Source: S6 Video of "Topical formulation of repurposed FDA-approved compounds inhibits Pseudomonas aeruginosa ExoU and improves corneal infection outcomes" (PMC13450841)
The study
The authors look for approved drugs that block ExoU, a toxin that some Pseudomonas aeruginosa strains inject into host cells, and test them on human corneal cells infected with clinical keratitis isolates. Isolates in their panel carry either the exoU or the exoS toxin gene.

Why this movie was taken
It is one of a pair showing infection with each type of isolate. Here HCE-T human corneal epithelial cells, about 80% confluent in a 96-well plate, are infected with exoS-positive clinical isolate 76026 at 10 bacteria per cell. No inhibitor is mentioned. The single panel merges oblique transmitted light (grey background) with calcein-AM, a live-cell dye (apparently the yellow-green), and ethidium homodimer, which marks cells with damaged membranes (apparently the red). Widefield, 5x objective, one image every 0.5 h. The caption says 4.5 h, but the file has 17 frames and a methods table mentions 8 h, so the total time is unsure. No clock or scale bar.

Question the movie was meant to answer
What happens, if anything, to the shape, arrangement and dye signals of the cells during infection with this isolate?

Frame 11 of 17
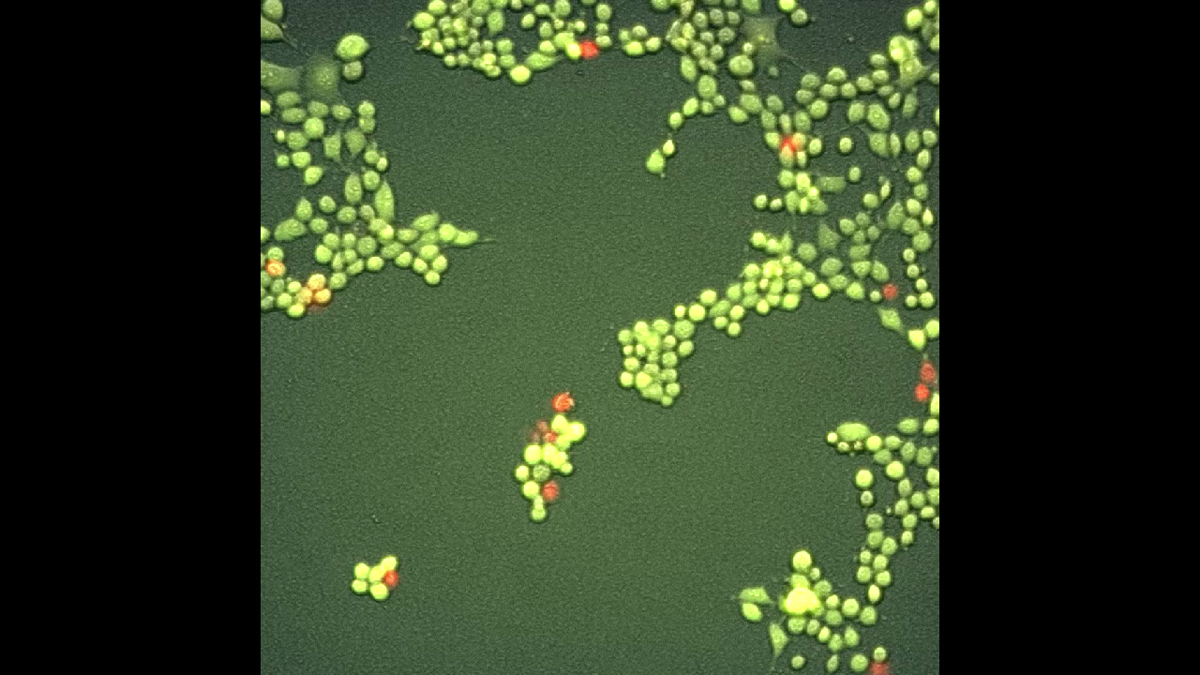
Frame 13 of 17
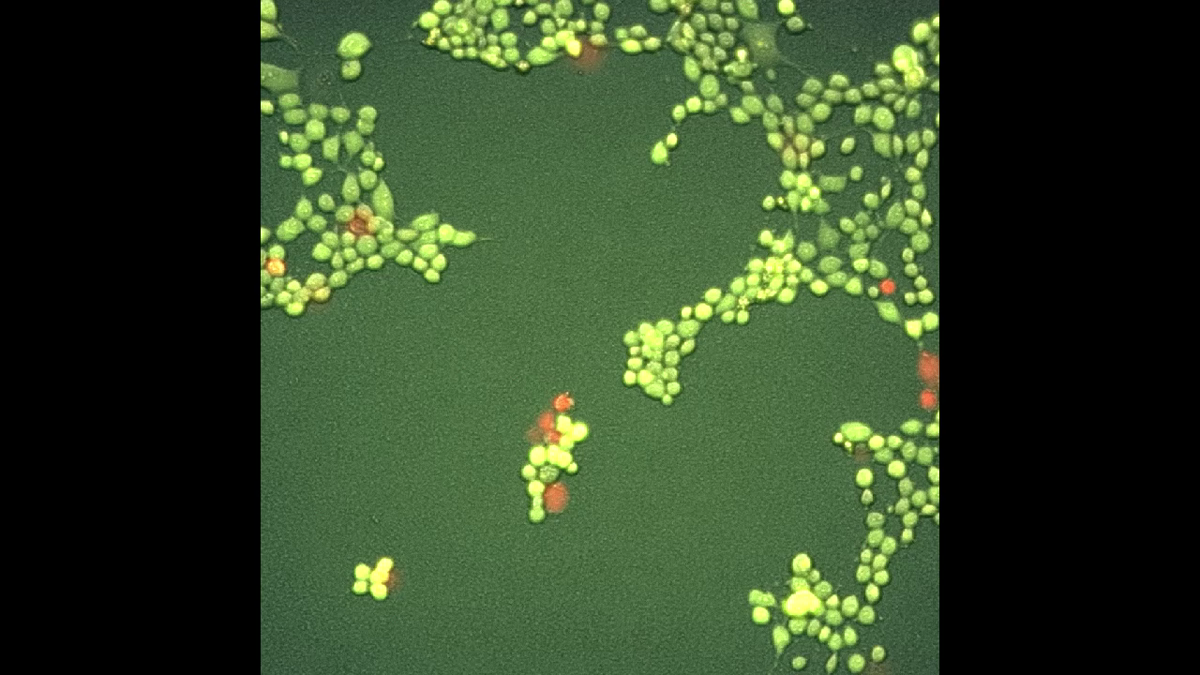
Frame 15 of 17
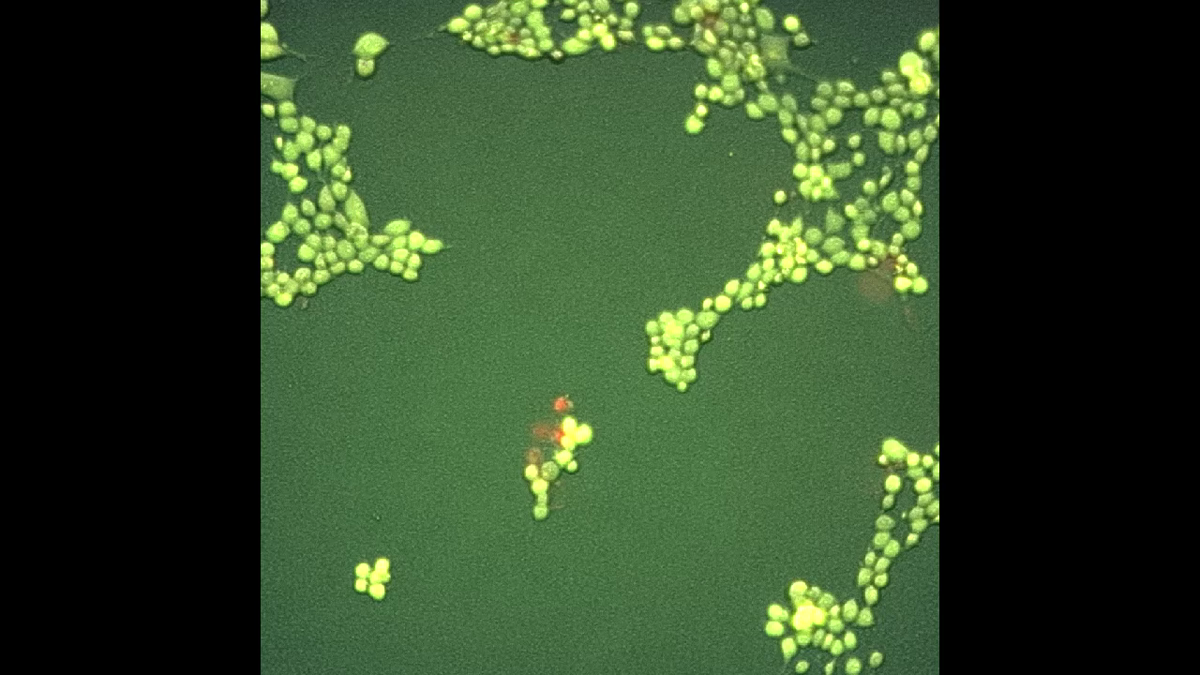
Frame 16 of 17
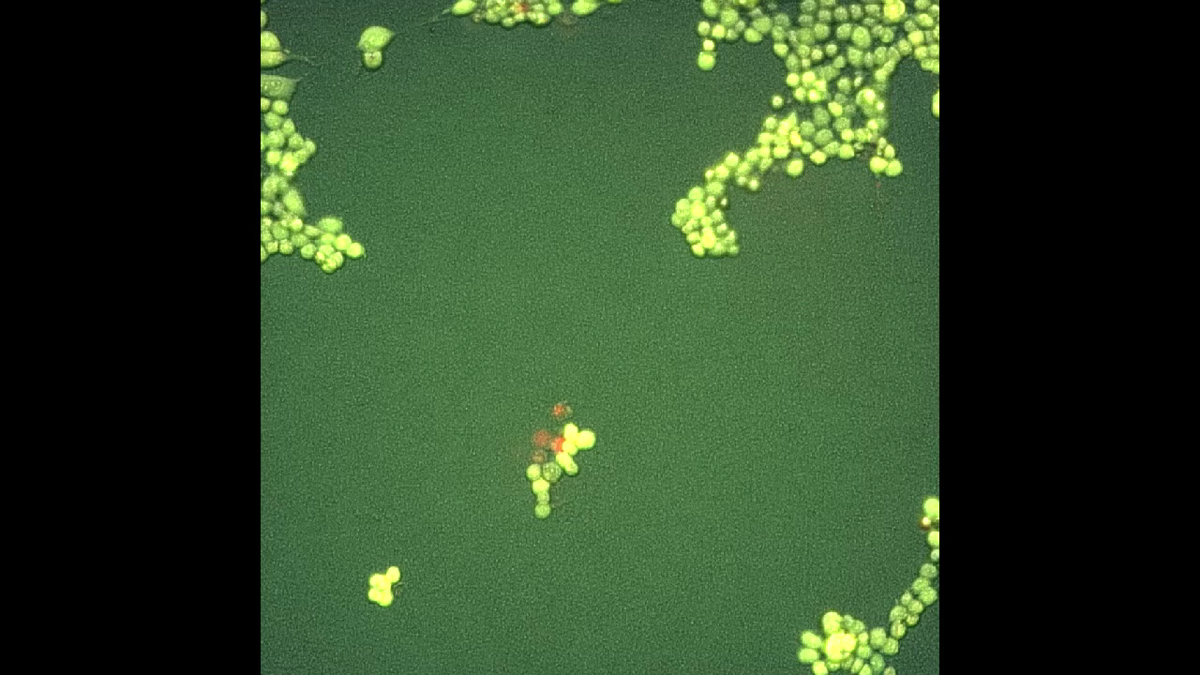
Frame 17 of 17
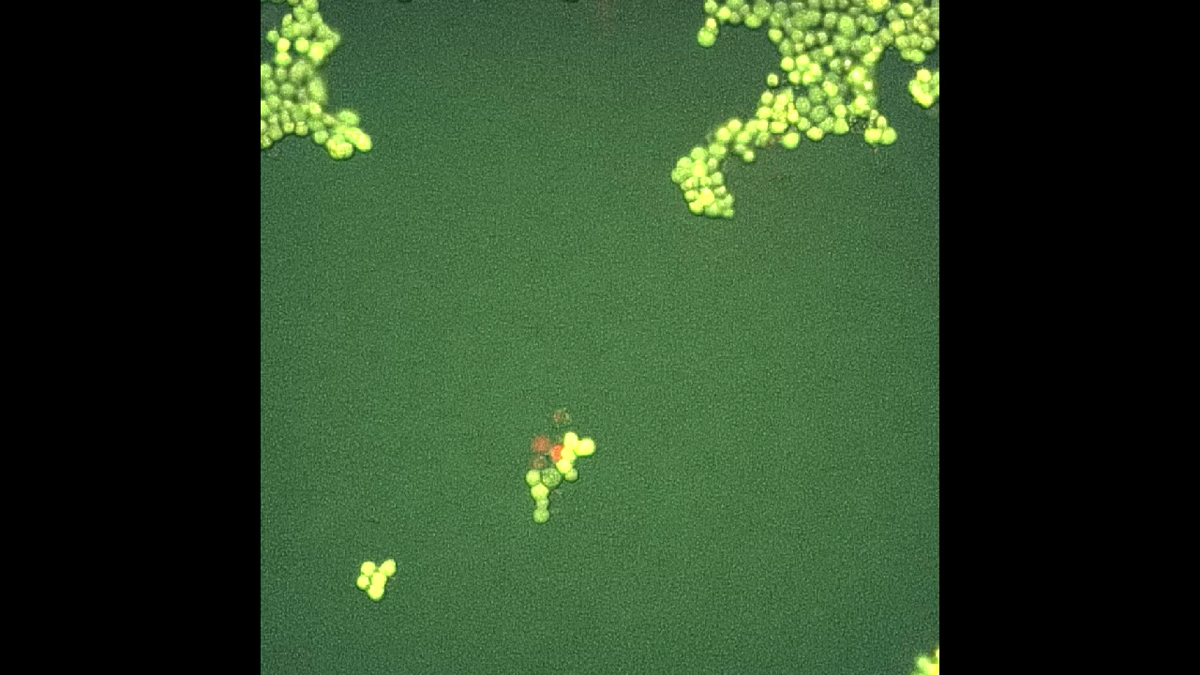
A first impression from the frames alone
Ethidium-positive nuclei disperse in one shared late window, whatever their time of permeabilization. Seen: cells that became positive at different times (about frames 7-10, plus the left-sheet site already positive in frame 1, apparently the same one) mostly go from compact and bright to a wide faint disc or fade, then vanish, in frames 12-15. The elongated island's lower cell is compact in frame 11, larger by 12, a wide disc in 13-14 and gone in 15. The compact cell at the right-hand margin changes from 14 to 15. The dead cell at the top of the elongated island is an exception and lasts to 16-17. Inference: a cell-intrinsic clock after lysis should spread these events out. A common window suggests an outside trigger that rises with the culture, such as secreted DNase or protease, osmotic change or bacterial density. The notes report similar late fading in the exoU movie, which would fit a toxin-independent trigger.

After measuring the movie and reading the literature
Dead cells' nuclei fall apart together, late
In two corneal cell cultures infected with different Pseudomonas isolates, most dye-stained nuclei of dead cells spread out and faded in the same late two to three frames, and that time did not follow when each cell had died; the cause is untested.

What cannot be tested comes first: no uninfected, cell-free-supernatant or enzyme-inhibitor control exists, so the cause is unknown.

When a cell's membrane fails, ethidium enters and stains its nucleus, and that red mark is usually treated as permanent. Here it is not. Compact red nuclei swell into faint discs and vanish. The best single case, at the right of the field, stays compact from frame 9 to 14, is 2.4 times wider at 15 with about the same total red, and is gone at 16. Conservation of signal is shown for that cell only.

Timing is the first reader's key claim. In nine timed cells of this movie, dispersal falls at frames 13-15 although calcein loss spans 5-13; a tenth disperses at 12. But two late cells carry that trend, and neither was ever seen as a compact red nucleus. The seven others alone cannot decide it (slope 0.19, SE 0.35).

The paired exoU movie supplies numbers. There 311 of 366 nuclei fall below half-peak at frames 14-15, and 55 of 69 isolated ones visibly widen. Dispersal does not follow lysis: slope -0.14, SE 0.08, n=316, where a fixed delay predicts 1. My first version (-0.06, SE 0.045) left out late dispersers. Most of those cells lysed within two frames, so the test is narrow. Total red falls as nuclei widen, and the picture loses some fine detail at the same frames, so blur or lifting contributes to an unknown degree. A few nuclei red near the start stay compact to the last frame, which argues against blur or bleaching as the whole story and shows that nuclear state matters.

I infer, without a test, a trigger that builds up outside cells. Secreted protease or DNase is a candidate: P. aeruginosa supernatant digests free histones, and AprA attacks proteins of neutrophil traps. Salt, acidity or accumulated light could also set a shared clock. Sheets retract in the same closing frames, but that has other explanations.

The paper's figures from this assay, Fig 5 and S9, stop at 4.5 h, apparently frame 10; Fig 1D and S6 Fig do not show nuclei over time. Nothing read in its text mentions dispersal. Bacterial attack on host chromatin is known in kind; what remains new is the shared late time in dead epithelium, in two wells. Filtered late supernatant on pre-permeabilised cells, with and without inhibitors, would decide it.

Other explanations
Fixed lag after lysis, 0.15: S5 slope is far from 1, but the lysis range is mostly two frames; the 7 compact S6 cells alone (0.19, SE 0.35) are weak evidence. 
Focus change or ghosts lifting off, 0.12: S5 fine detail falls at frames 14-15 and the field shifts 3 px. Against it as sole cause: S6 neighbours stay sharp, and in S5 a few early-red nuclei stay bright and compact at 17. 
Medium change (salt, pH) from bacterial growth, 0.15: also external; fits the shared time; not separable here. 
Cumulative light damage to dye-bound DNA, 0.07: a shared exposure clock also fits S5; the two late S6 cells argue against it only weakly. 
Bleaching or scaling, 0.03: would not widen nuclei. 
These overlap, so are not a strict partition.

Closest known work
Nearest, opened: PMC4977296: P. aeruginosa PAO1 supernatant, diluted 200-fold, digests about 90% of free histones in 30 min; DNA and F-actin protect. Same: secreted activity against a chromatin protein. Differs: purified histones, no nuclei, no timing. 
Opened: PMC8044376: AprA degrades protein components of neutrophil traps. Same: extracellular host chromatin. Differs: traps, not lysed epithelium. 
Opened: PMC11984736: nuclear decondensation in infected neutrophils at 1-3 h, Sytox live imaging. Differs: intrinsic programme, not a late shared time. 
Not opened, abstract only: PMC3235130, neutrophil elastase cleaves histones and exposes DNA to nuclease; PMC4629202, lists P. aeruginosa DNase genes. 
Left as new: the shared late time of spreading in dead epithelial nuclei, in two wells. Searches in checks found no report of it.

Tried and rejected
S5 onset by 50% of maximum red was dropped because red brightens for hours after calcein loss. The first S5 timing searched only from frame 13, and the first slope excluded late dispersers; rerun without either limit in a check, same conclusion with wider error. Nuclei were seeded at frame 12; seeding at frame 9 found 298, of which 14 had no frame-12 match, so a few may have moved or gone earlier. 38 of 366 had no detected calcein loss and are not in the slopes. The automatic S6 onset table was replaced because it mis-timed the flat cell. One crop missed the elongated island and was redone. The left-edge site was rejected. Several of the nine early-red S5 tracks are duplicates of the same objects and some of them fade, so resistance of old dead nuclei is an observation on a few cells, not a rate.

